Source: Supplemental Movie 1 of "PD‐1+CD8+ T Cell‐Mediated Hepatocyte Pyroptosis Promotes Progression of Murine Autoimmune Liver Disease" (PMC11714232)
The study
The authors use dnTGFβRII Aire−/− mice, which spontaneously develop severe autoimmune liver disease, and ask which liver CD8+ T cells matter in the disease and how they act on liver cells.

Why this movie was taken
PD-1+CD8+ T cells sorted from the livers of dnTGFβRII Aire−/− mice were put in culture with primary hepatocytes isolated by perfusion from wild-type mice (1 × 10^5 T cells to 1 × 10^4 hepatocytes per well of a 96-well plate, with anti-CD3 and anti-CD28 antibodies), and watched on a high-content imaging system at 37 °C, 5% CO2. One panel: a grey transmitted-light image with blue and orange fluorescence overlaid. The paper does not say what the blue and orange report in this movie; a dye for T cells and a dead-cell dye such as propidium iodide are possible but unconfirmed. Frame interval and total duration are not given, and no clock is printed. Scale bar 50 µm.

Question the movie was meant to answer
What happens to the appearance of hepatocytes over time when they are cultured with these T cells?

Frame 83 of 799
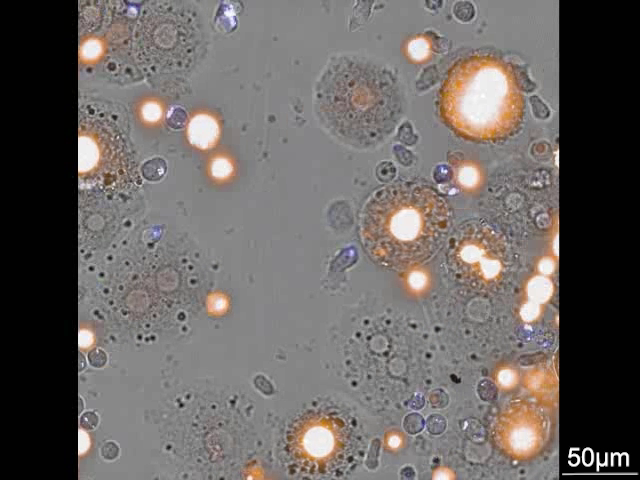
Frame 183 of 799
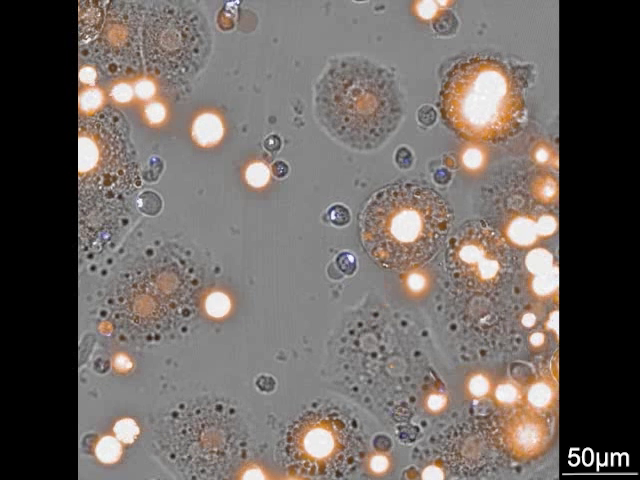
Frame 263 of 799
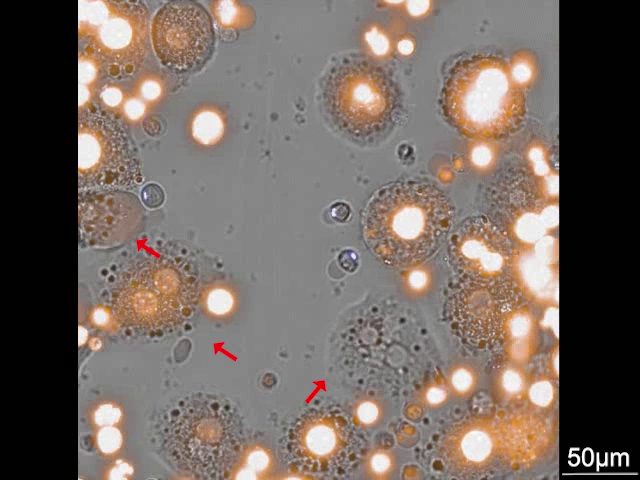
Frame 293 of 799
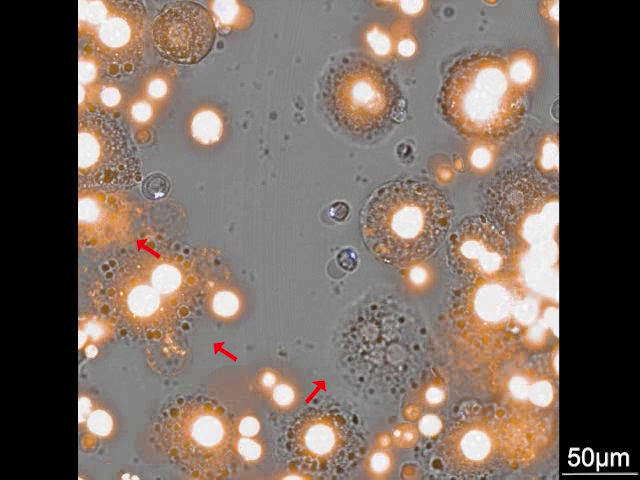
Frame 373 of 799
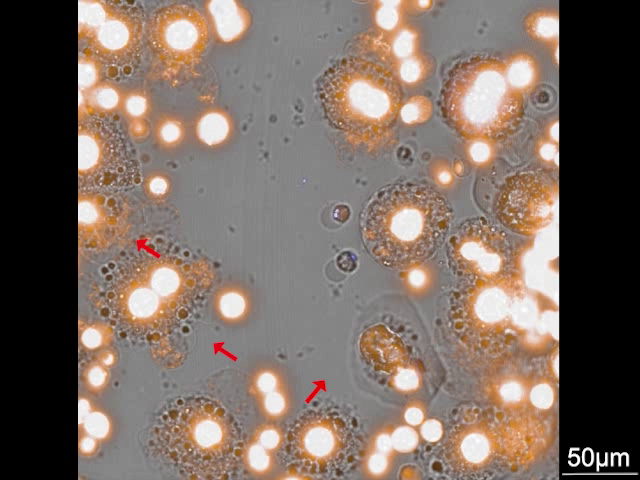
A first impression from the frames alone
A small labelled body tracks across a hepatocyte nucleus, becomes a ring-bounded granular body, and shrinks before the cell balloons. Seen: a small body with the weaker label lies at one rim of the nucleus at frame 160 and at the other side by 182. It is an irregular bright body at 183, a ring-bounded round body beside the nucleus at 205-228, and only bright granules by 251-263. The hepatocyte coarsens and its nucleus gains faint signal over the same period, then it balloons at 273 and fills at 283. The notes do not describe this sequence. Together with the ring-bounded compartment in the upper-middle hepatocyte, it could be a second case of a T cell or T-cell fragment being taken in and degraded. Known from other work: autoreactive CD8+ T cells can enter hepatocytes (PMC7247839). Inference: uptake may load or injure the host cell. A cell crawling over the top and fragmenting there would look the same in one plane.

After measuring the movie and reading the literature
T-cell-like bodies cross a hepatocyte; one stays
In one of eight liver cells followed, T-cell-like bodies appear over the cell and a bright granular remnant then stays beside its nucleus until the cell bursts, but the movie cannot show that a single body made the whole journey or ever entered the cell, and three of the other seven cells decline and burst without any such resident body being seen.

The claim needs three tests. Whether the body is inside the hepatocyte cannot be tested: there is one focal plane, no membrane marker and no second movie. Whether it is one body came out against the claim. Whether it steadily shrinks also came out against it.

Each original image is held for about ten file frames, so I examined one image per time point. Small bodies do lie over this hepatocyte: a dark body with a blue end at 141, a ring left of the nucleus at 151, a blue spot at 161, a faint smear 32 µm away at 171, bright bodies right of the nucleus at 181 and 191, nothing discrete at 201, a ring with a blue rim at 211, a blue fragment at 221, then an unlabelled ring-bounded granular body from 231. They exceed same-cell controls at 181, 191 and 211-281, narrowly at 211 and 241. One traveller cannot be distinguished from several.

From 231 the body hardly moves. Its bright area fluctuates between 54 and 71 pixels and rises to 96 at ballooning, when it is displaced outside the bleb; a remnant lasts to frame 797. Retention with the corpse fits either uptake or adhesion.

Of eight hepatocytes followed by eye, this sequence is clear in one (the target) and ambiguous in one more (L, with a blue body at 161-191, then bright granules, then ballooning at 241). A third has a perinuclear ring with no seen entry. Five show no resident body at 91-281. Bright granules without a labelled body appear in three of those five, so granules alone are not T-cell evidence.

Injury by uptake is not shown. Three of the five body-free cells (C, E, F) lysed by about 341 too, and C's nuclei gained orange earlier and more strongly. Against my reading, the target's rise starts only after the first body arrives, all three cells with a body or ring lysed by about 341, and D and G, with none, lysed later. Eight cells cannot settle this. In the paper's AML12 cells, ballooning occurs even across a transwell.

The paper uses the movie for pyroptotic morphology and does not report uptake. CD8+ T-cell entry and degradation in hepatocytes is already described; human CD8+ cells in co-culture instead migrated between hepatocytes. My reading is T cells crossing a declining hepatocyte and leaving an adherent remnant (about 60%), uptake about 22%, host granules about 13%. If uptake were proven, it would be a new instance of a known process; the lasting remnant after host lysis would be the only new part.

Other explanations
1. T cell or fragment taken in and degraded: about 22%. For: ring outline, perinuclear rest, no label after 221, retention, possible repeat in L. Against: no entry seen, track broken, no steady shrinkage, displacement outside the bleb at ballooning. Deciding test (z-stack with membrane marker) cannot be run. Label loss is weak evidence: blue fades across the whole field (overview), and a blue-free ring is already present at 151.

2. Host refractile granules or vacuole at 231-271, unrelated to labelled bodies: about 13%. For: E and F, and weakly D, develop bright granules with no labelled body seen over that region (3 of 5 body-free cells). Against: a discrete ring with blue rim at 211 close to the 231 position.

3. Uptake injures the host: not shown, under 10% (a sub-case of rival 1). For, and against my reading of coincidence: target nuclear orange begins only after the first body at 141; the 3 cells with a clear, ambiguous or ring-like body (target, L, A) all lysed by about 341, and D and G, with none, lysed later. Against: C, E and F (3 of 5 body-free cells) also lysed by about 341. C1 rose 8 to 29 and C2 8 to 24 at 91-161 when the target rose 1 to 6 by the same local-subtracted measure; E stepped from 8 to 31 at 171-191 without a resident body. In Fig. 7A, AML12 cells balloon across a 0.4 µm transwell at 72 h, so contact is not obligatory there (a cell line, not these cells).

4. Focus, drift or compression: remaining about 5% as main source. Field drift was a few px in the window. Weak blue at 171 is unreliable.

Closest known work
Nearest opened: PMC7247839 (passages), a review describing suicidal emperipolesis: autoreactive CD8+ T cells enter hepatocytes and are degraded in lysosomes, blocked by wortmannin. Same cell pair and proposed fate. Differs: entry and degradation established there, not here; there it clears T cells and blockade worsens hepatitis. Left as new, if uptake were proven: a remnant of the T cell outlasting the host hepatocyte's lysis in a PD-1+CD8+ co-culture.
PMC3189041 (Benseler 2011, primary paper): could not be opened.
PMC7057271 (passages): human hepatocytes engulf live CD4+ T cells, shown with z-stacks; CD8+ cells migrated between hepatocytes, which favours crawling here.
PMC6991671 (passages): CD8+ emperipolesis in biliary cells correlates with apoptosis, and cites a study in autoimmune hepatitis where it appeared to induce hepatocyte apoptosis. Fixed biopsies.
PMC5790054 (not opened; title and abstract opening): hepatocyte efferocytosis.

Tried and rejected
Single continuous track: unproven (gap at 201, 32 µm jump). Steady shrinkage: not supported by bright area. Drift or compression as sole source: rejected where contrast exceeds controls. Raw nuclear orange: fixed positions, saturates; replaced by local-subtracted values for target and neighbours; G in a check is unreliable because of adjacent halos, and the a check search takes a local maximum, so small values are biased upward. Earlier wording that neighbours generally show the same decline was narrowed to 3 of 7 (C, E, F).
Upper-middle hepatocyte A as companion: a ring beside its nucleus from about 141-161 fills with orange at 201-231 before the nucleus; no blue cell is seen to enter it, so it may be a vacuole, nucleus or engulfed cell. It behaves differently from this body and does not corroborate it.

